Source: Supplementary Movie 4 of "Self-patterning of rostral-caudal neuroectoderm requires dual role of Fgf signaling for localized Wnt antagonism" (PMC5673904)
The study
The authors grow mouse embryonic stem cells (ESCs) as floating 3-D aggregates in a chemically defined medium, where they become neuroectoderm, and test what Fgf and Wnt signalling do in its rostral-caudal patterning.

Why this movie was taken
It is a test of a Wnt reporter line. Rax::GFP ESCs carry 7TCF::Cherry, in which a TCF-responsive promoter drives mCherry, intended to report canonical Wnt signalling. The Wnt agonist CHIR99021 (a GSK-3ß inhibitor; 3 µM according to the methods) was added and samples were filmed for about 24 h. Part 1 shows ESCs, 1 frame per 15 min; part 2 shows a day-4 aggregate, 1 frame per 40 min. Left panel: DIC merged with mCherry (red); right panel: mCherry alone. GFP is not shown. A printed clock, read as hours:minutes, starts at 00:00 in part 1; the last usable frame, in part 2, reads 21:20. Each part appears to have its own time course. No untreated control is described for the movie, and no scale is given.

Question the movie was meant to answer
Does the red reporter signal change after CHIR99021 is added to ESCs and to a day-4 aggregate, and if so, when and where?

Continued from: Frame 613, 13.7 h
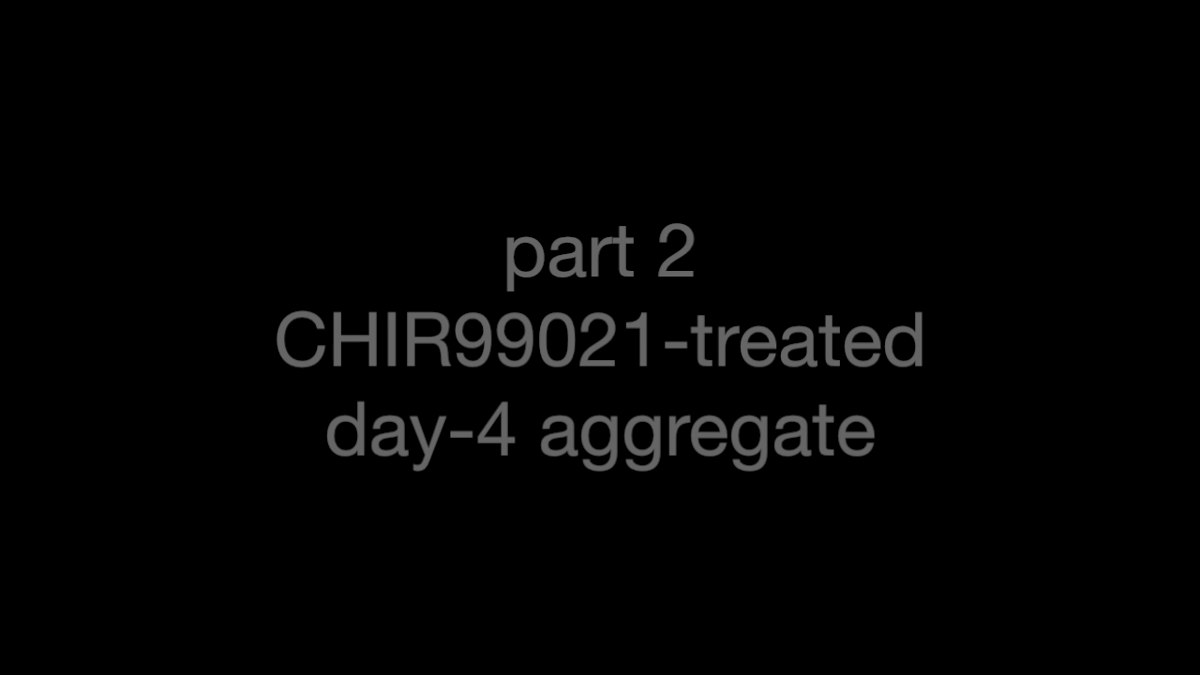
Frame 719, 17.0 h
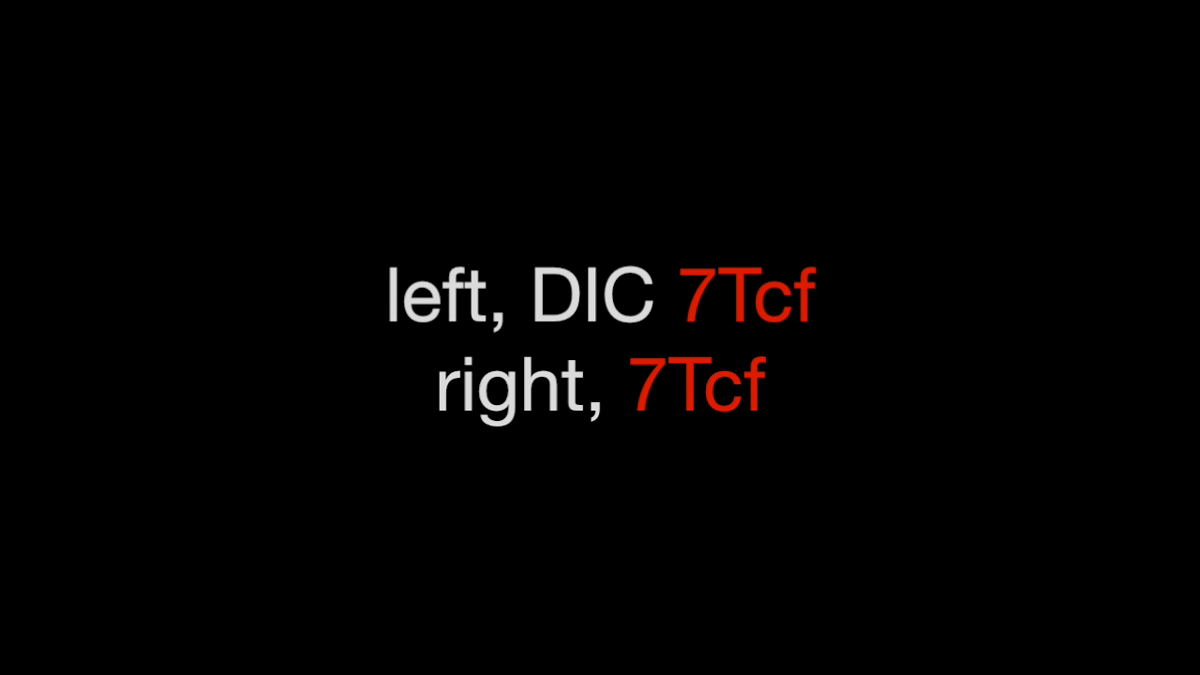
The day-4 aggregate has not yet appeared, so no cell behaviour or TCF activity can be read from this interval. Only titles are shown, confirming that the coming signal is the 7TCF reporter alone, and the hours in the label are not time spent in CHIR99021.

Because Rax::GFP is left out, a responding cell cannot be matched to rostral (Rax-positive) or other identity. The movie can therefore show where the aggregate's cells drive TCF-dependent mCherry, but not which fates they are adopting. The first image will matter most: unlike the nearly silent ESCs, cells in an aggregate could already carry some mCherry from their own Wnt ligands, and only a rise above that level would suggest a response to the drug. With 40 min between images, single mitoses will probably be missed, so tissue-scale changes will be the more reliable evidence.

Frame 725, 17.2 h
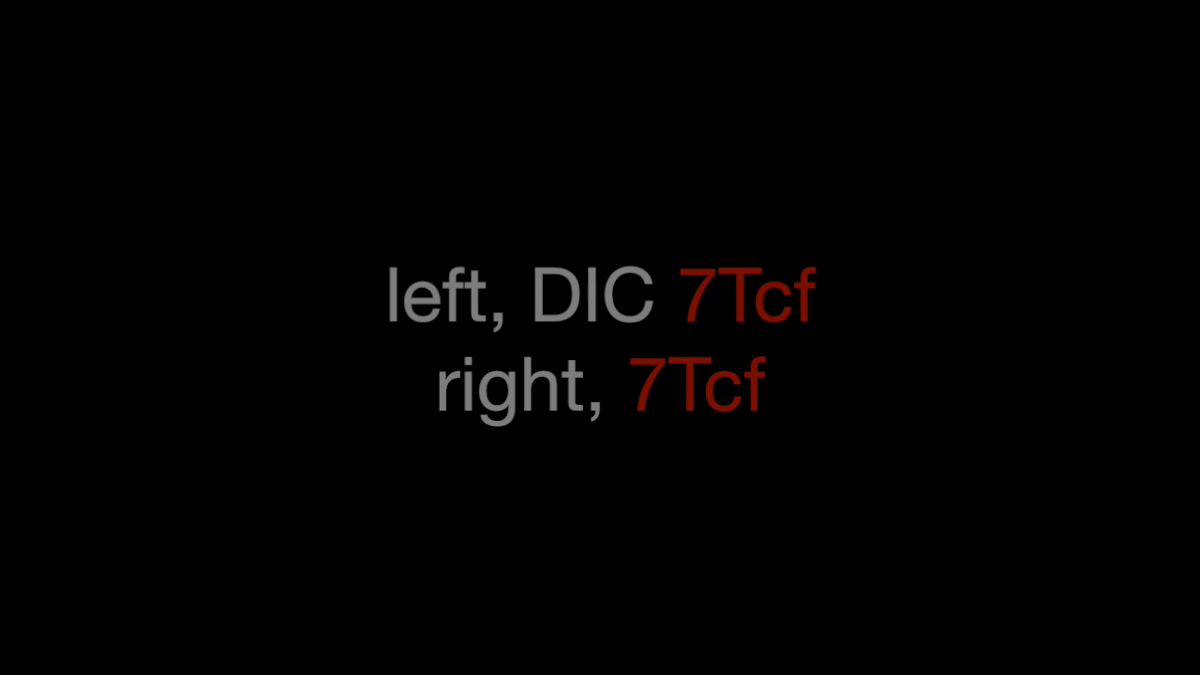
The day-4 aggregate is still not in view, so this interval says nothing about its cells or their TCF activity. Only the title is fading out, and that dimming is not a loss of mCherry.

The ESC result cannot simply be carried over to the aggregate. CHIR99021 bypasses ligand and receptor in both, but differentiating cells may differ from ESCs in their ß-catenin pools, their TCF/LEF factors (Tcf7l1, for example, is a prominent repressor in mouse ESCs) and in whether the transgene stays unsilenced. A rise from a low starting level would suggest that these cells, too, can turn stabilised ß-catenin into transcription, while a failure to rise could reflect any of these differences rather than a lack of drug action.

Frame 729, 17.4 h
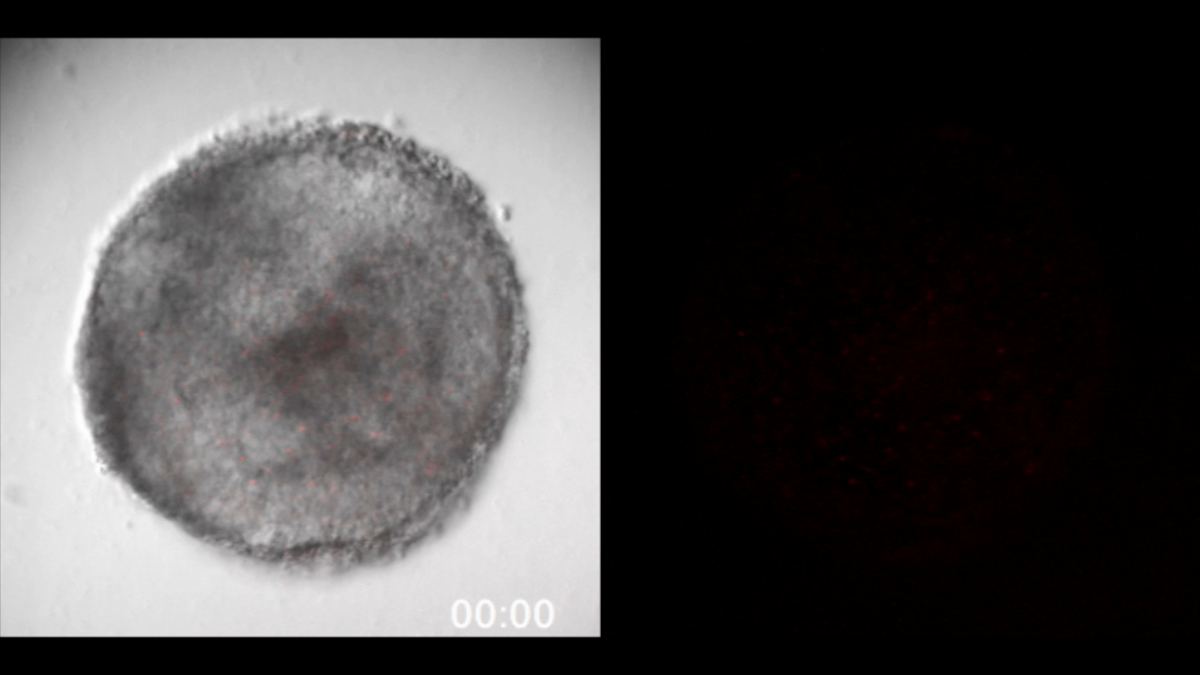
The day-4 aggregate starts with its TCF reporter nearly silent, so its cells carry little mCherry of their own when the clock reads 00:00. That sets a low baseline: if these cells make Wnt ligands, the resulting activity is too weak or too recent to have built up much of this stable protein.

The exception is a scatter of faint puncta and haze, mostly in the central and lower parts of the aggregate. The puncta look too small to be whole reporting cells, and are probably autofluorescent debris, lysosomes or mCherry aggregates, although a few weakly active cells cannot be excluded.

The cells have packed into a compact, nearly round body with a distinct rim, consistent with cadherin adhesion and perhaps an outer epithelium, as expected of early neuroectoderm, though no marker shows this. A few small bodies cling to the surface, probably shed or dying cells. The darker centre may reflect thickness or internal cell death, and light loss there could hide weak signal.

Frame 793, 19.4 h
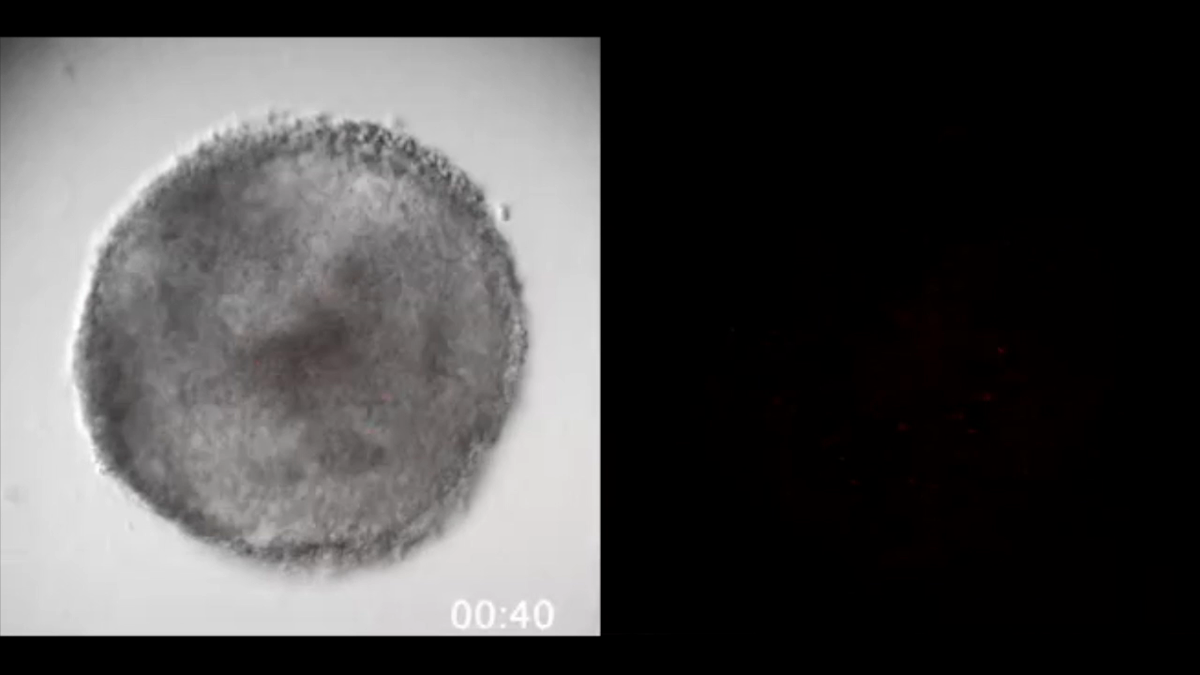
The day-4 aggregate has not yet answered CHIR99021 with visible reporter output. Only 40 min have passed on its clock, and mCherry shows no rise anywhere in the tissue. That is expected: even if GSK-3ß is already inhibited and ß-catenin is building up, mCherry must still be made and matured, and the ESCs needed about 4 h before it was detectable. Silence here therefore cannot distinguish responsive cells from unresponsive ones.

Most of the faint puncta and haze have faded, but much of that loss occurs while the clock still reads 00:00, so it is compression smoothing away weak signal, not reporter shut-off. About a third of the brightest puncta return at the same place after 40 min, far more than chance would give. Those are probably real objects, such as debris, lysosomes or mCherry aggregates, while some of the others may have been camera noise.

The aggregate keeps its size, round outline, dark centre and attached surface bodies, so its cells show no early drug-induced compaction, shedding or collapse at this scale.

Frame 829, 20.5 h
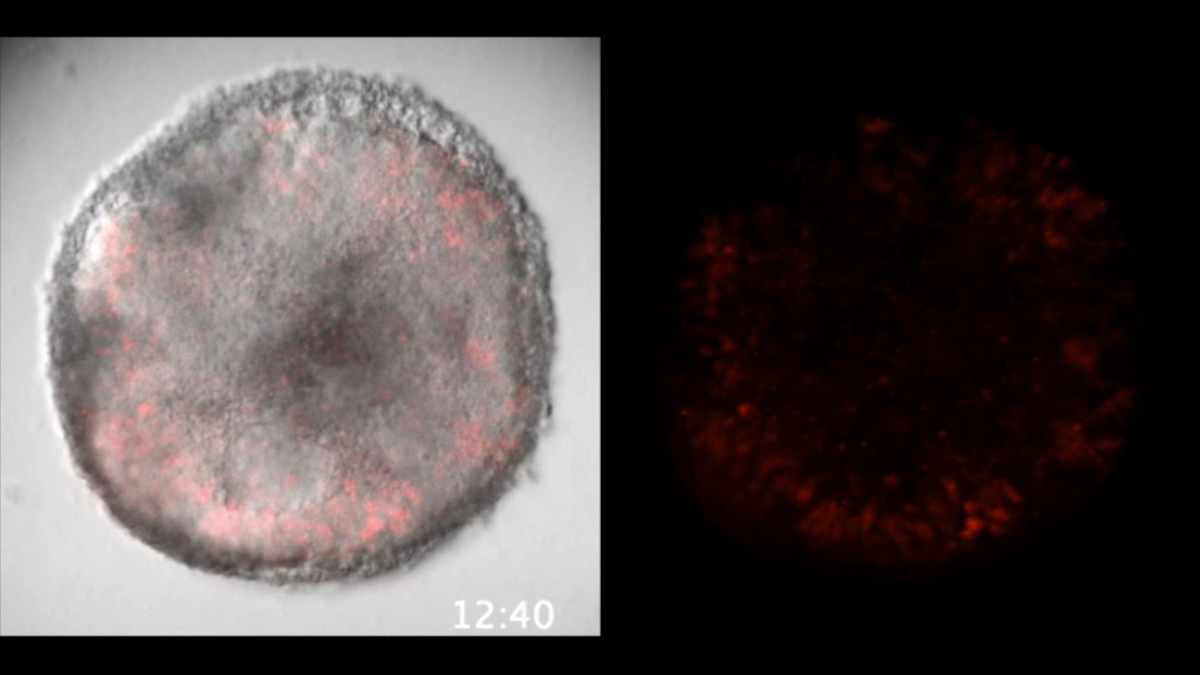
The day-4 aggregate's cells have now switched on the TCF reporter, so this differentiating tissue can drive it too. mCherry stays flat through 04:40, starts to climb between 05:20 and 07:20, first as a weak haze in the lower periphery, and is clear in several peripheral patches by 10:40. By 12:40 these form a broken ring. Detection comes a little later than in the ESCs, but imaging depth and sensitivity may differ, so slower signalling is not shown.

Some spontaneous Wnt activity is expected at this age. In the study's movie of an aggregate of the same line, described without CHIR99021, the reporter also rises from about day 4.5, but only on one side. Here all sides of the tissue respond, which makes CHIR99021 the likelier cause, although that aggregate was not a matched control.

The ring lies inside the outermost rim and is weakest at the upper left. Its patchiness suggests unequal cell competence or transgene expression, while the dark core could reflect scattering, unresponsive cells or poor drug access. Some reporting cells along the lower edge look radially elongated, as in a neuroepithelium.

The aggregate also widens by about an eighth, probably through proliferation, swelling or flattening. A smooth, rounded zone becomes outlined inside the lower reporting band, perhaps a lumen, though DIC alone cannot establish this.

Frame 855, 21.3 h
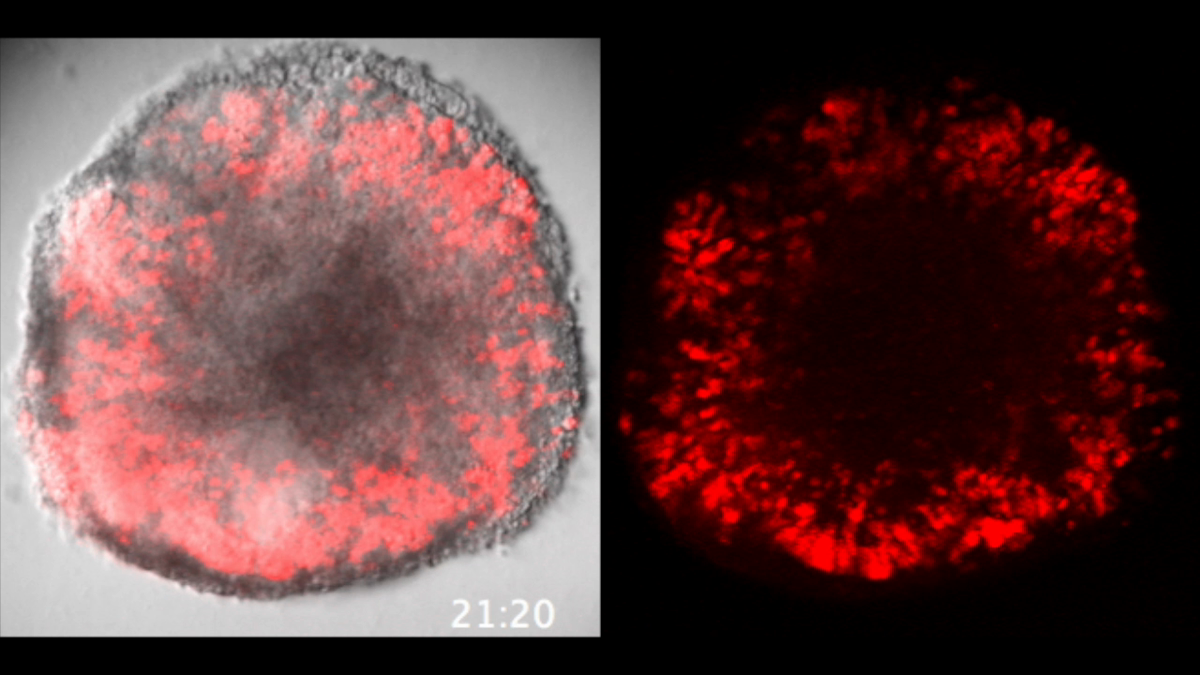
The day-4 aggregate's cells keep building up mCherry, turning the broken ring into a broad, nearly continuous peripheral band. The band's signal rises about fourfold from 12:40 to 20:00, as expected if TCF-driven synthesis continues and the protein is stable; the stronger look at 21:20 comes from display rendering, since the mean signal barely changes from 20:40. Most initially dim sectors catch up, so much of the earlier patchiness was delay or low rate. The upper-left sector rises too but still lags, at about a third of the brightest one, and non-reporting cells may remain between bright ones. This spread around the whole circumference differs from the one-sided activity in the same study's aggregate described without CHIR99021.

Many reporting cells are radially elongated, and by 18:00–20:00 a cluster on the upper-left flank radiates from a common point, resembling a neuroepithelial rosette, though no polarity marker confirms it. A few reporting cells also appear in the outer rim from about 16:40, so the rim is not wholly silent.

The aggregate widens by another tenth or so, probably by proliferation or flattening. Its core darkens in DIC and stays dim in mCherry, so light loss, poor drug access and unresponsive cells remain possible. Without a matched untreated control, CHIR99021 is the likely cause, not a proven one.

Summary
CHIR99021 inhibits GSK-3ß, which should spare ß-catenin from destruction and let it drive mCherry from the TCF-responsive promoter. Because the drug acts below the receptors, the movie tests the cells' capacity to respond, not their natural Wnt signalling.

The ESCs begin nearly silent (part 1, 00:00). mCherry is detectable from about 04:00 and rises while the cells are still flat. The upper cells lag, reach about four-fifths of the lower ones by 16:30 and match them by 17:30; most of the colony reports strongly at 24:00. Meanwhile the cells repeatedly round and re-spread, which briefly concentrates the signal. One cell very probably divides at 00:30–00:45, before the reporter appears, and another probably around 13:00, so the treated cells seem to keep cycling.

The day-4 aggregate also starts nearly silent. Weak signal begins to climb between 05:20 and 07:20, forms a broken ring by 12:40 and a broad peripheral band by 21:20, while the core stays dim and the tissue widens by about a fifth. A long-lived mCherry reports accumulated output, so neither rise gives the pathway's moment-to-moment activity.

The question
Yes: mCherry rises in both samples after CHIR99021. In ESCs it goes from near background (00:00–03:15) to detectable from about 04:00 and high across most of the colony at 24:00, except for a few weakly reporting areas. In the aggregate it emerges between 05:20 and 07:20, first in the lower periphery, and by 21:20 fills most of a peripheral band, sparing much of the outermost rim and the core.

The movie answers clearly whether and when detectable signal rises, but only partly where, because a dim core may reflect poor light or drug penetration. It has no untreated control. In the study's movie of a same-line aggregate described without the drug, the reporter rises from about day 4.5 on one side only, so a ring on all sides here points to CHIR99021; that sample is not a matched control, so cause is likely but unproven. Onset times cannot be compared strictly between samples.

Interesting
First, one or two ESCs stay weakly reporting among bright neighbours (16:30–24:00). Their signal hardly rises until about 19:00, then roughly doubles, but remains near a third of the colony's typical level, so they may respond late and weakly rather than not at all; overlap with bright neighbours could contribute. They might have partly silenced the transgene or hold less active ß-catenin. I am fairly confident that the area contains cells, but not of the cause. Staining for ß-catenin and a TCF target such as Axin2, with a constitutive reporter, would separate these.

Second, much of the aggregate's rim lags behind the band just inside it, although the rim should meet the drug first. This could mean a different cell state, perhaps an outer epithelium, or simply the position of the focal plane. My confidence is moderate. Clearing and sectioning, with mCherry, Axin2 and identity markers including Rax, would test this and the silent core.

Third, reporting cells on the upper-left flank radiate from a common point (18:00–21:20), like a neuroepithelial rosette. Confidence is low without polarity markers; ZO-1, aPKC and N-cadherin staining, with untreated aggregates, would show whether it is a rosette and whether Wnt activation affects it.

